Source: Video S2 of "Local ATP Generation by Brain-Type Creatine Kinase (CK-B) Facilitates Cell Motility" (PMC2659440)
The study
CK-B is an enzyme that exchanges high-energy phosphate between phosphocreatine and ATP. The authors ask whether its presence, activity and position in the cell matter for spreading and migration of mouse astrocytes and fibroblasts.

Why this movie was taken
It compares immortalised mouse embryonic fibroblasts lacking both CK-B and adenylate kinase 1, given back one protein each. Four panels: upper left YFP (control), upper right MYR-YFP (membrane-targeted control), lower left CK-B (native, cytosolic), lower right MYR-CK-B (membrane-targeted by a myristoylation tag). Cells were grown to confluence around a circular barrier, which was removed so they could move onto empty fibronectin-coated glass; bFGF was added as stimulus (100 ng/ml on the title card, 200 ng/ml in the methods). Phase contrast, 10x objective, no fluorescence shown. The movie opens with a title card in each panel. One image every 10 min, for 24 h; a clock is printed at upper right. No scale bar is visible in the frames supplied.

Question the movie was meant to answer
How do the movement and shape of the cells compare across the four panels?

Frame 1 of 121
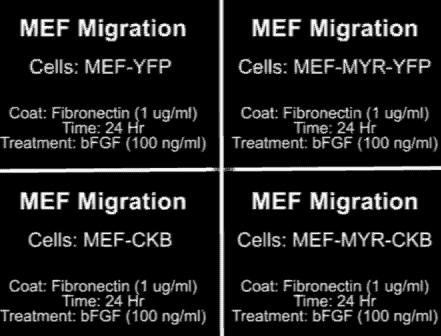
The system is a sheet of mouse embryonic fibroblasts whose edge has just been freed to move onto empty fibronectin. In fibroblasts generally, integrins grip fibronectin, actin polymerising behind the front membrane pushes out a lamellipodium, and myosin II pulls the cell body and tail forward; bFGF, acting through its receptor kinases, promotes this motility. Actin subunits bind ATP before they assemble, and myosin burns it, so a protruding edge may have a high local energy demand. CK-B can meet such demand by regenerating ATP from phosphocreatine, and adenylate kinase does so from two ADP. These cells lack both CK-B and AK1, which leaves them with less capacity to buffer ATP far from mitochondria and glycolysis.

Each panel restores one protein. YFP and MYR-YFP control for expression and for the membrane tag, CK-B returns the enzyme to the cytosol, and MYR-CK-B should concentrate it at membranes. If local ATP supply limits protrusion, the CK-B cells should spread or advance differently from their controls, and the tagged enzyme tests whether position matters.

The first frame holds only title cards naming the four lines, the fibronectin coat and bFGF, so the cells' starting shape, density and edge position cannot yet be judged.

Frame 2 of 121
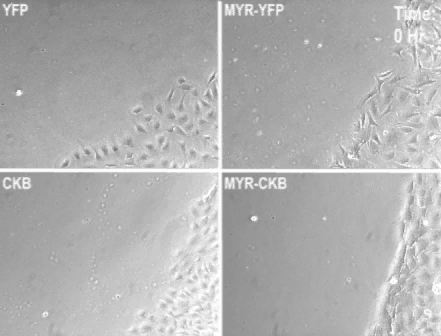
At 0 h all four fibroblast sheets border empty fibronectin, and no panel yet shows a broad front of lamellipodia. The cells have probably only just lost the barrier and must still break symmetry: with neighbours on one side and free matrix on the other, new adhesions and Rac-driven actin assembly can be biased outward.

The sheets do not start alike. YFP cells are small and fairly loosely packed along an uneven edge, while MYR-YFP cells are more often spindle-shaped or angular with thin processes. CK-B cells are packed more densely. MYR-CK-B cells form the smoothest margin, with elongated cells lying along it and a strong phase halo suggesting a thick or raised rim, perhaps shaped by the barrier.

Density and edge crowding can themselves alter migration, so these differences cannot yet be credited to the enzyme. Each sheet's later advance and spreading should be judged against its own starting edge.

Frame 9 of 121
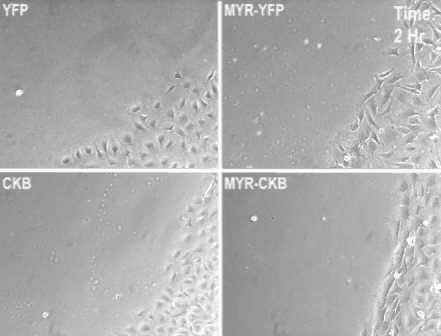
Over the first 2 h the fibroblasts are mostly reorganising at the edge, and the sheets have advanced little. This fits a lag in which cells build new adhesions, polarise and loosen contacts before sustained migration. YFP edge cells change shape and shift only slightly, a few near the top of the margin stretching or separating, and the MYR-YFP front holds nearly the same line while its angular cells extend and reorient.

The clearest change is in MYR-CK-B: its thick rim loses much of its halo, first along the upper margin, where cells now look flatter and more separate, and the lower edge moves slightly outward. The rim cells are probably relaxing onto fibronectin, supporting the idea that the barrier had helped shape it. CK-B cells also appear less crowded at the margin, with a small outward shift.

Both CK-B sheets began with denser or more heaped edges, so release from crowding could explain this as well as better ATP supply. No difference in migration is yet established.

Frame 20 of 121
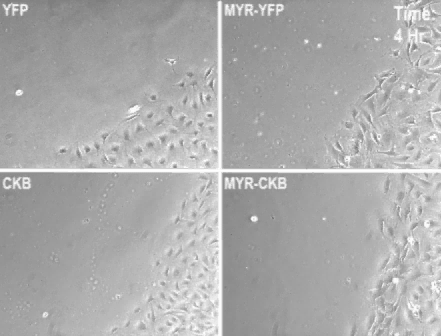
The two CK-B sheets are now moving from reorganisation into outward migration, while the control fronts progress less. MYR-CK-B cells dismantle the rest of their rim, from the upper margin downward. The cells that lay side by side along the edge separate, many turn at an angle to it, and the upper ones step onto free fibronectin. CK-B cells also advance and space out along much of their front without obvious scattering, so neighbours probably follow as room opens.

YFP cells shift outward modestly. One near the top moves ahead, drawing out a thin tail, so its front has advanced faster than its rear adhesions release. Another edge cell elongates, then becomes compact and very bright by 4 h, meaning it has rounded up, either for mitosis or by losing adhesion. MYR-YFP cells keep changing shape, but their front barely moves.

This is the first hint of a CK-B-associated advantage, though relief of the denser starting edges could still produce it.

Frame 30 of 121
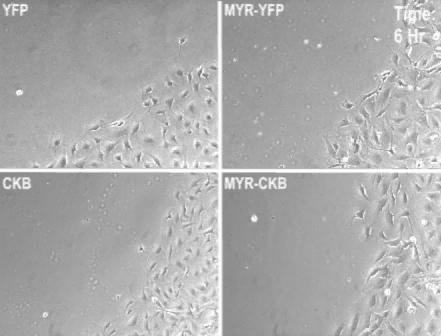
The MYR-CK-B fibroblasts have switched from loosening their rim to migrating as individuals, and they make the clearest gain by the 6 h mark. Upper edge cells that lay as thin spindles along the margin broaden into crescents and triangles, separate and advance, which suggests that they have repolarised with wide protrusions toward free fibronectin. Lower down, larger fan-shaped cells emerge more slowly from the crowded edge. CK-B cells advance too, as a looser, spaced-out front with one scout ahead.

The controls are not static. YFP cells spread and push out modestly, and the leading one moves farther ahead, trailing its tail. The rounded YFP cell soon re-elongates on the matrix, so it had not detached for good; division is possible but not resolved. MYR-YFP cells extend and reorient, with only a small local bulge in their front.

The contrast with MYR-YFP fits membrane-localised ATP regeneration aiding protrusion, but YFP's progress and the unequal starting density keep this provisional.

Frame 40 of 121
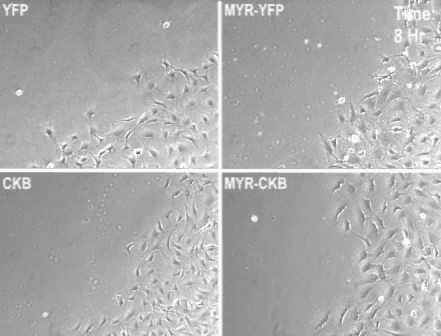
The fronts now differ as much in how cells move as in how far. MYR-CK-B cells keep the lead: the upper group advances separately, with dark, narrow bodies inside wide, faint margins that are probably thin lamellae. They alternate between compact crescents and branched triangles, so the broadening noted at 6 h is part of repeated repolarisation rather than a lasting switch. One draws out a long tail, showing that its rear adhesions release late. CK-B cells also advance, most clearly along the lower margin, while their scout becomes crescent-shaped.

YFP cells gain ground too, but many leaders are narrow and tailed, and the distant scout rounds up again. Just behind the YFP front a cell rounds up inside a bright halo for less than an hour, and two cells lie side by side in its place by 8 h, so it has divided. The MYR-YFP front stays nearly still; just behind it, another cell remains rounded for about an hour, possibly in mitosis, though no division is resolved.

Better local ATP supply could favour broad protrusion over tail-bound stretching, but YFP's progress weakens a simple CK-B advantage in distance.

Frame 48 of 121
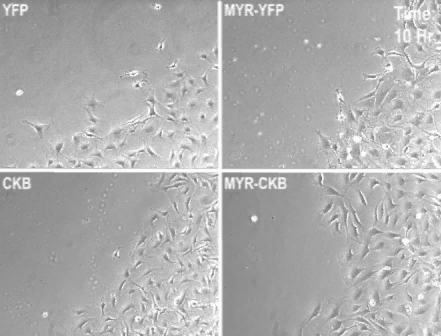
The MYR-CK-B front keeps advancing, but its upper cells now move as a group. Bodies that were well separated at 8 h line up as narrow, near-parallel spindles along the outer side of the group, suggesting that shared polarity or crowding from following cells is keeping them together; cell-cell junctions cannot be seen. Lower down, a leader pushes out while its tail trails behind it.

CK-B cells also gain ground midway along their margin. Their scout rounds up and moves farther out, regaining only short processes, so this compact state is not confined to controls.

The YFP scout stays compact as it moves away, and other leaders separate from the sheet, several bright and weakly spread; one at the lower margin instead broadens into a triangle. Behind them, a rounded YFP cell comes to hold two dark bodies within one bright outline and then becomes two linked cells, a second division in this line. In MYR-YFP, a rounded edge cell begins to re-extend, but the front gains little.

These shape changes weaken my earlier contrast between broad CK-B protrusion and tailed control cells. The firmer difference is cohesion: YFP scatters while CK-B fronts stay populated, perhaps partly through their higher density.

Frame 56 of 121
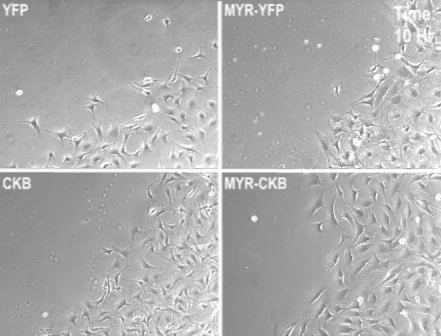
The MYR-CK-B fibroblasts keep advancing, mainly because cells behind the leaders now move up. The lagging middle of their front gains the most, so the margin straightens. In the upper group the parallel spindles soon separate into crescents and triangles with wide, faint margins, so the alignment I attributed to shared polarity or crowding was brief, and each cell still repolarises on its own. CK-B cells likewise fill in behind their scout, which branches and steps slightly outward as slender cells reach the mid-margin.

YFP leaders persist less in direction: one elongates and moves farther out while the scout drifts back, leaving the two side by side and compact. Without neighbours behind them, these cells probably lose a consistent outward bias. An edge cell rounds up and stays bright, possibly in mitosis. In MYR-YFP, one cell parts from the margin and several others round up, suggesting division or weakened adhesion, with almost no net advance.

Sustained recruitment could reflect CK-B's energy supply, but higher starting density would also provide followers.

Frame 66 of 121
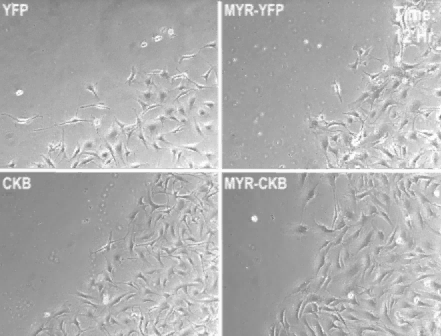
The MYR-CK-B fibroblasts keep gaining ground, but their upper leaders start to outrun the cells behind them. One leader pushes a wide, faint lamella onto free matrix and breaks away. Another draws out a long thin tail, so its rear adhesions probably release late, and cell-free gaps open behind the tip. Followers fill the middle as oblique spindles, while the lower margin edges forward. CK-B cells advance as a body along most of their front, although their scout barely moves.

YFP cells scatter further. A lower leader stretches into a two-ended spindle, suggesting competing fronts that cost it direction, while the distant compact cells, joined by another from the margin, drift back toward the sheet. The edge cell that rounded up is replaced early in this interval by two adjacent cells that spread and move apart, so its rounding was mitotic and the division left both daughters attached.

In MYR-YFP, a few branched cells step off the upper margin and a lower one projects outward, the first clear local gains. Fewer cells there are rounded, so lasting adhesion loss looks less likely than transient rounding or division. MYR-YFP is delayed, not incapable of migration.

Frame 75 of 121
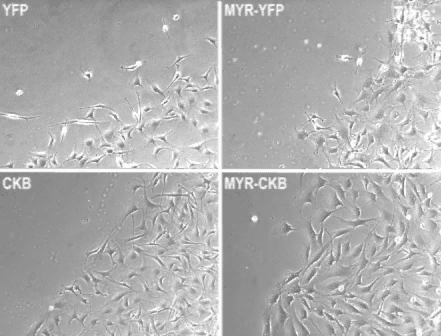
The MYR-CK-B front now advances most at its lower shoulder, where cells form oblique, nearly end-to-end streams that meet a fan of spindles at the margin. Fibroblasts commonly align by steric contact and by following neighbours, which probably organises this pattern; tension between cells is possible but not visible. Higher up, rounded cell-free spaces widen as cells spread into triangles joined by long processes. The lone leader retracts its broad lamella into a compact star and gains only a little ground, so followers nearly keep pace.

CK-B followers draw level with their scout, making an almost continuous front of stretched and branched cells.

YFP cells remain scattered. One distant compact cell returns toward the sheet and re-elongates, but two move outward again, so the return drift I described was not shared or lasting. Several lower leaders become long spindles along the margin, limiting net outward progress. In MYR-YFP, a detached cell rounds and re-extends with no division resolved, two others become compact, and the lower front edges forward.

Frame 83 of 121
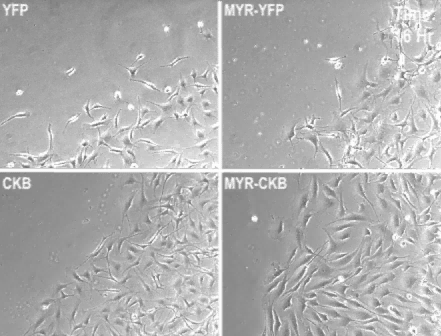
The MYR-CK-B shoulder now puts its activity into ordering rather than gaining ground, while the front above it keeps filling outward. Cells behind the lower shoulder draw into longer, more parallel oblique streams, while edge spindles lie along the margin and the shoulder barely advances. Contact guidance between crowded neighbours probably drives this and may limit outward progress there. Higher up, cells move up to line the margin behind the lone leader, which narrows into a compact bar but still edges outward, while others curve around an open space within the sheet.

CK-B cells hold a continuous front; long edge cells shorten and the upper margin fills, with little overall advance.

YFP leaders change most: their margin-parallel spindles break up into shorter, scattered cells, and several cells near the edge round up, some within about half an hour. Mitosis or weakened adhesion remains possible. One distant cell elongates and moves farther out. In MYR-YFP, the lower group extends long processes with a modest local gain, the single detached cell stretches, and two other detached cells that had moved well apart come together and touch.

The slowing MYR-CK-B shoulder means that its lead is not a constant speed advantage.

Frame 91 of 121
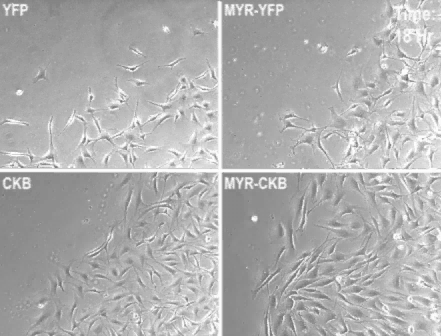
The MYR-CK-B shoulder gains ground again. Cells in the oblique streams draw into longer, closely parallel spindles, and those at the tip push past the margin, so alignment probably does not hold the front back as I suggested at 16 h. Higher up, the lone leader narrows and stalls while others line up beside it. The cells curving around the inner space separate and shorten, one stretching into it, so that arc was brief. CK-B cells keep a filled front, with small outward steps near the scout and little overall advance.

Several rounded YFP edge cells respread into slender, branched cells, which favours reversible rounding over lasting adhesion loss. One distant cell fans out and moves farther away, while another stays round and immobile. In MYR-YFP, the two detached cells that had come into contact part again: one rounds up farther out, the other elongates nearer the sheet. They met as separate cells, so this is not a fresh division. It fits contact inhibition of locomotion, in which colliding fibroblasts stop protruding at the contact and repolarise away from each other [PMC4761371]. The lower group advances slightly.

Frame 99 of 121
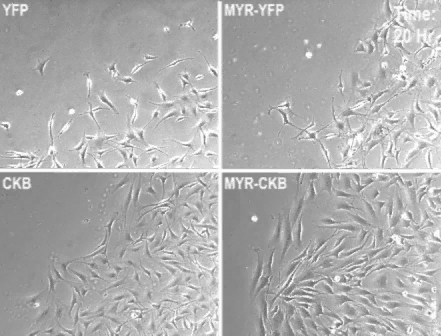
The MYR-CK-B fibroblasts now gain little distance; they turn along the margin and fill the gap behind it. Cells at the shoulder tip, which pointed obliquely outward at 18 h, swing until nearly parallel to the edge, and those above elongate and line up the same way. Cells on the inner side of the open space form parallel spindles pointing into it, so followers are using free matrix inside the sheet as well as outside. Contact alignment probably organises both, with no sign here that enzyme position sets the direction.

CK-B cells stay cohesive, gaining slightly near the scout; long cells now line a shallow bay in the margin, perhaps under tension.

YFP cells keep scattering, and several more round up, while the distant round cell remains immobile, so its adhesion or viability may be lost. In MYR-YFP, the elongated detached cell rejoins the upper margin, while the cell it had parted from stays round farther out. The lower group stretches into a chain and edges outward.

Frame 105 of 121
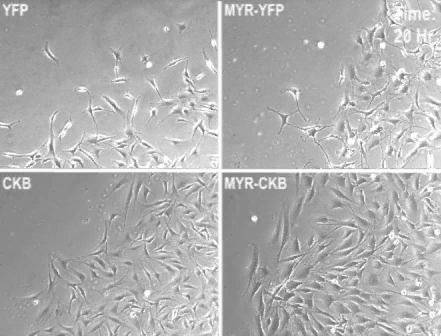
The MYR-CK-B fibroblasts loosen their order without gaining much ground. Needle-like cells behind the shoulder tip shorten and broaden, their processes now crossing, while a long spindle still lies along the margin. A cell enters the open space behind the upper edge group, but the spindles across from it lose their parallel array. Each cell probably continues to renew its protrusions, so contact alignment lasts only while neighbours keep compatible directions.

CK-B cells remain cohesive and nearly stationary overall; one near the scout extends a long, thin process outward, with little movement of its body.

YFP cells turn over their shapes individually: the far scout narrows into a spindle, while another cell rounds beside a compact neighbour. The MYR-YFP chain opens as its upper outer cell pulls away, trailing a long process, and the lower one stays three-armed. The round MYR-YFP cell shifts abruptly without extending processes, suggesting that it is weakly attached and drifting, so its position is poor evidence of migration.

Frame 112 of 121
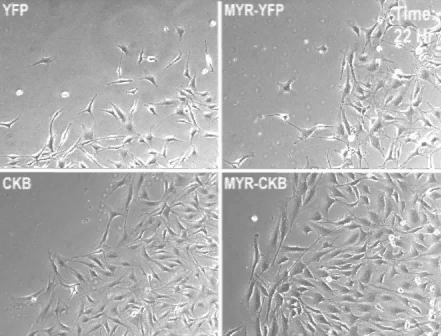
The fibroblasts keep reshaping while the fronts gain little, and rounding again proves reversible. The MYR-YFP cell I took to be weakly attached and drifting now flattens into a small star, so it could still re-adhere, and I was too quick to discount it. The chain comes apart further: its upper outer cell pulls its long process in, becomes compact and respreads farther out as a star, while the three-armed cell stretches into a two-ended spindle that still reaches its inner neighbour.

YFP cells behave similarly. One moves outward and rounds up, the far scout branches again, and the rounded cell beside its neighbour respreads. The older round cell remains immobile.

MYR-CK-B cells loosen their oblique streams, and a compact cluster forms behind the shoulder tip, perhaps by contraction or crowding. Long spindles still line the margin and the inner space stays open. CK-B cells hold their front.

Shape turnover in every line means that CK-B is not essential for repeated respreading.

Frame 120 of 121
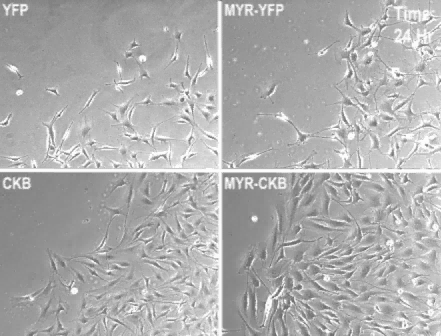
The MYR-CK-B fibroblasts end the day by bunching rather than advancing. The compact cluster behind the shoulder tip persists, with surrounding cells fanning toward it. A long spindle on its outer side, already lying there at 22 h, becomes strongly bright only at the end. The halo means that this cell, or a few stacked together, is thicker, probably heaped by crowding or by myosin contraction that outpulls adhesion. The lower margin moves only slightly outward, while the long edge spindle shortens to a compact shape. CK-B cells hold their cohesive front; one near the scout becomes a bright sphere, with no division seen.

Among YFP cells, one that had rounded up respreads within about half an hour, and the far scout shortens, then re-elongates farther out; the older round cell never moves. In MYR-YFP, one star stretches toward the sheet and the chain's two cells stay linked, with little net advance.

By 24 h, per length of starting edge, MYR-CK-B has covered roughly 1.6 times the ground of CK-B and more than twice that of either control; the controls end closer together, YFP scattered and MYR-YFP with only a few outliers. That fits a CK-B contribution, but starting crowding remains an alternative, and one field per line cannot show that enzyme position matters.

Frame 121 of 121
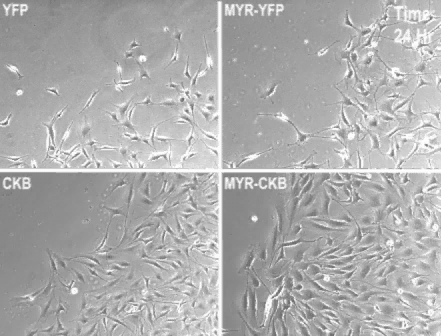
None of the four fibroblast sheets visibly changes between these last two frames: the bright MYR-CK-B spindle beside its cluster, the CK-B front, the scattered YFP cells and the linked MYR-YFP pair all keep their shapes and positions. Even thin processes, which these cells remodelled throughout the day, stay as they were, so this is probably a repeat of the final image rather than a true pause, and it is no evidence that migration has stopped.

The conclusion at 24 h therefore stands. Both CK-B sheets hold populated, nearly continuous fronts and have covered more ground than either control, YFP cells disperse, and MYR-YFP started late, although every line can still polarise and respread. Restored ATP buffering may help sustain protrusion and recruitment, but ATP was not measured here, and the denser CK-B starting sheet and the crowded MYR-CK-B rim could also supply more followers.

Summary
Fibroblasts move by pushing out actin-rich fronts, gripping fibronectin and contracting their rear, all of which consume ATP. CK-B can regenerate ATP from phosphocreatine; ATP was not measured here. Over 0–2 h the freed sheets mainly reorganised, and MYR-CK-B cells relaxed a thick, crowded rim. By 4–6 h both CK-B sheets were advancing, MYR-CK-B slightly ahead, as edge cells separated and broadened. From 6 to 12 h followers kept the CK-B fronts populated, while YFP leaders scattered, rounded up and changed direction; three rounded YFP cells divided. MYR-YFP lagged until its first clear local gains around 12 h, then gained at least as fast as YFP. CK-B slowed from about 12 h. MYR-CK-B formed oblique streams from about 14 h but kept up its pace until about 16 h, then slowed. By 20 h its cells also lined the margin; by 22–24 h some had bunched into a cluster, with one bright, thick spindle beside it. Cells in every line kept extending, retracting and respreading, so CK-B is not essential for motility.

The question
The movie answers this partly. Shape and cohesion differ clearly: at 12, 20 and 24 h (frames 66, 99, 121) both CK-B lines hold populated, nearly continuous fronts, and MYR-CK-B cells are often broad or aligned. YFP cells are sparse, narrow and scattered, while MYR-YFP cells are branched with long processes. Per length of starting edge, MYR-CK-B covered roughly 1.6 times the ground of CK-B by 24 h and more than twice that of either control, though YFP cells travel far individually. At frame 2 the CK-B sheet was denser than the controls; MYR-CK-B was crowded mainly at its rim. Each line appears in one field, so causation by CK-B is unproven, and MYR-CK-B's larger advance cannot be credited to enzyme position. Distinct images come only about every half hour, so brief events can be missed.

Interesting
First, MYR-CK-B cells form streams (14–20 h), then a compact cluster (22–24 h). Crowding or contraction could heap them; I am confident of the pattern, not the cause. Density-matched sheets, myosin inhibition and traction-force imaging would test this.

Second, YFP cells disperse while CK-B cells stay together. CK-B might strengthen contacts or spreading, but density could suffice. In a companion movie of the same study (Video S3), CK-B and MYR-CK-B cells given cyclocreatine, which interferes with creatine kinase, end as open fronts of long-armed cells. That supports a role for the enzyme, although those sheets also started differently. Match density, compare catalytically inactive CK-B, stain cadherins and track cells with labelled nuclei.

Third, rounding has more than one meaning. Three YFP cells rounded up and were replaced by two cells (about 7–12 h), so some rounding is mitosis. Others simply respread, and one MYR-YFP cell re-adhered after looking loose (20–22 h), so an adhesion–contraction cycle is also likely. Imaging a chromatin marker with paxillin would separate these, and an ATP sensor would show whether energy dips precede non-mitotic rounding.

